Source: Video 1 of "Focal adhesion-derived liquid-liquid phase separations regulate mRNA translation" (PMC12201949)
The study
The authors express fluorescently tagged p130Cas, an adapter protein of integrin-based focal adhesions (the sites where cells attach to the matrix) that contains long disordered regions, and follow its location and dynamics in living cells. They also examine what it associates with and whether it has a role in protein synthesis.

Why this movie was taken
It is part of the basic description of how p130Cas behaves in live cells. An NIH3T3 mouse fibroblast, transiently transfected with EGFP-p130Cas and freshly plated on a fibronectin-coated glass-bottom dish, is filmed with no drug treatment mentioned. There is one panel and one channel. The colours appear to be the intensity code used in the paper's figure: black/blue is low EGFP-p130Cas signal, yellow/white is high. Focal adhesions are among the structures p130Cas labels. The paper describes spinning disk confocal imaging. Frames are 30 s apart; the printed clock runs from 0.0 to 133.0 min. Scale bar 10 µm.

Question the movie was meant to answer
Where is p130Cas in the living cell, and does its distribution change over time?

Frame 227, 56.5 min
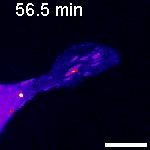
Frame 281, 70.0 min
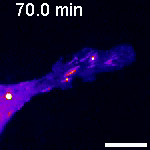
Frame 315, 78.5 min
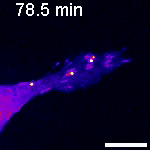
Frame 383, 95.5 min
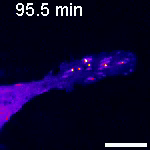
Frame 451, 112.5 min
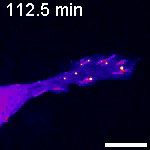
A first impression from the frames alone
The strongest long-lived adhesion loses its streak as a p130Cas body grows on it. Seen: this anchor, about 4 µm long, holds bright p130Cas from the mid-40s to about 72 min. From 73-74 min a body grows midway along it. The streak around the body is shorter at 76-79.5 min, nearly gone at 83.5 min and absent at 87-91 min, when only a smaller body remains nearby. This differs from the adhesions that survive a body's departure. Inference: in some adhesions the body may accompany or drive disassembly by drawing in p130Cas, so bodies might be an exit route for a dissolving adhesion. Ordinary turnover with a coincident body is also possible.

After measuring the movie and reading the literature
Adhesion fades while a p130Cas droplet sits on it
In one fibroblast a long-lived attachment site lost its p130Cas streak over about ten minutes while a p130Cas droplet sat on it; its front end was already fading before that droplet formed, and whether droplets cause or only accompany such losses is untested.

Whether a droplet empties the adhesion under it cannot be decided from these movies: body centres are clipped, this cell has one channel, and nothing was perturbed. What can be checked is presence and order.

The observation holds for the one adhesion described. A large rear adhesion carries a bright p130Cas streak into the early 70s of minutes. A body forms on it at 73-74 min and the streak is gone by 86-87 min. Measured through matched masks, so that the body's own glare does not count as loss, the remaining streak is 0.86 at 75-77 min, 0.28 at 81-83 and 0.04 at 87-89.

Order in this cell argues against the body as the starting cause. The front stretch had faded from 74 to 28 by 58 min and to 8 by 73 min. That erosion was partial: the middle held, and an earlier body left the rear end at 71-73 min. Under the new body the tail stayed steady until 80 min, then went. During that loss the body's clipped signal fell from 2566 to 1546.

Video 3 points the other way. An upper adhesion group had no decline before its first bodies at 64-67 min; then streak fell from 2647 to 861 between 67 and 76 min while bodies rose from 1215 to 4481, and a stretch between bodies faded too. Total signal rose, so the bodies also drew p130Cas from elsewhere. These bodies survived and moved off, contrary to my first version, which used too small a box.

Counting what I measured, 3 of 5 body-bearing adhesions or groups lost most of their streak with or soon after bodies, while 2 of 5 kept it for 15-30 min; one of those fell later. One neighbouring adhesion without a detected body vanished as well. Five adhesions chosen by eye give no rate.

My reading is ordinary turnover with condensation accompanying it, at about 50%. A shared upstream change, or the body draining the adhesion, remain open. Lobe narrowing as the cause is inference.

The source paper reports droplets leaving and rejoining adhesions, without parent-adhesion fate in what I read. A 2026 study already shows tensin-1 condensates forming on adhesion disassembly. What is left is single-adhesion timing for p130Cas in two adhesions. Unsaturated p130Cas with paxillin or integrin, over many adhesions with and without bodies, would decide it.

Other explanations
1. The body drains or drives the adhesion (about 20%). For: Video 3 upper, where body gain and streak loss coincide and the stretch between bodies fades. Against: in Video 1 the body is full-size by about 76 min while the tail is unchanged to 80 min and the body later shrinks. In Video 3 streak plus body rises from about 3000 to 5900 (61 to 79 min), so bodies also recruit from elsewhere. Clipping makes body gain a lower bound, so draining is not excluded.

2. Shared upstream change (about 25%): for example lower phosphorylation dissolves the plaque and lets p130Cas condense. Consistent with low phospho-p130Cas in droplets (Figure 2N). One channel without perturbation cannot separate it.

3. Artefact (about 5%): clipping, colour conversion, masking, focus. The loss survives matched masks, and other adhesions stay bright during it. Loss of p130Cas need not be loss of integrin or paxillin.

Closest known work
Nearest opened: PMC13396368 (opened in part; Nat Commun 2026): tensin-1 condensates form on focal adhesion disassembly or limited integrin engagement and act as reversible reservoirs. Same: condensates accompany adhesion loss. Left as new: single-adhesion timing for p130Cas bodies, n = 2 (Video 1 anchor, Video 3 upper group).

PMC12201949 (opened, the source): droplets leave and rejoin adhesions; parent-adhesion fate not measured.

PMC2956669 (opened in part): p130Cas signalling raises focal adhesion turnover; no droplets in the passages read.

PMC8791637 (opened in part): p130Cas phase separation in nascent adhesion assembly.

Lee et al. 2023 PNAS on tensin-1 in focal adhesion disassembly: not available; title only, from the reference list in a check.

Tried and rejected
- Withdrawn from my first version: that Video 3 bodies are almost gone by 98 min and that bodies dissolve with the adhesion. That came from a fixed box the bodies had left; with a wider box they persist at about 1900-2000 at 94-100 min.
- Also withdrawn: the Video 3 ratios after 84 min in a check, for the same reason.
- The upper-middle 'gain' in Video 1 (517 to 1749) may include movement and merging of neighbours, so it is used only as persistence.
- The plain streak curve is unreliable where discs cover the streak; replaced by matched-disc ratios.
- Gaussian fits to clipped bodies were unstable, some at the bound.
- A body-free Video 3 streak declined slowly, 720 at 66 min to 255 at 90 min, in a fixed box; movement out of the box was not excluded.
- Video 5 could not supply parent-adhesion fate.

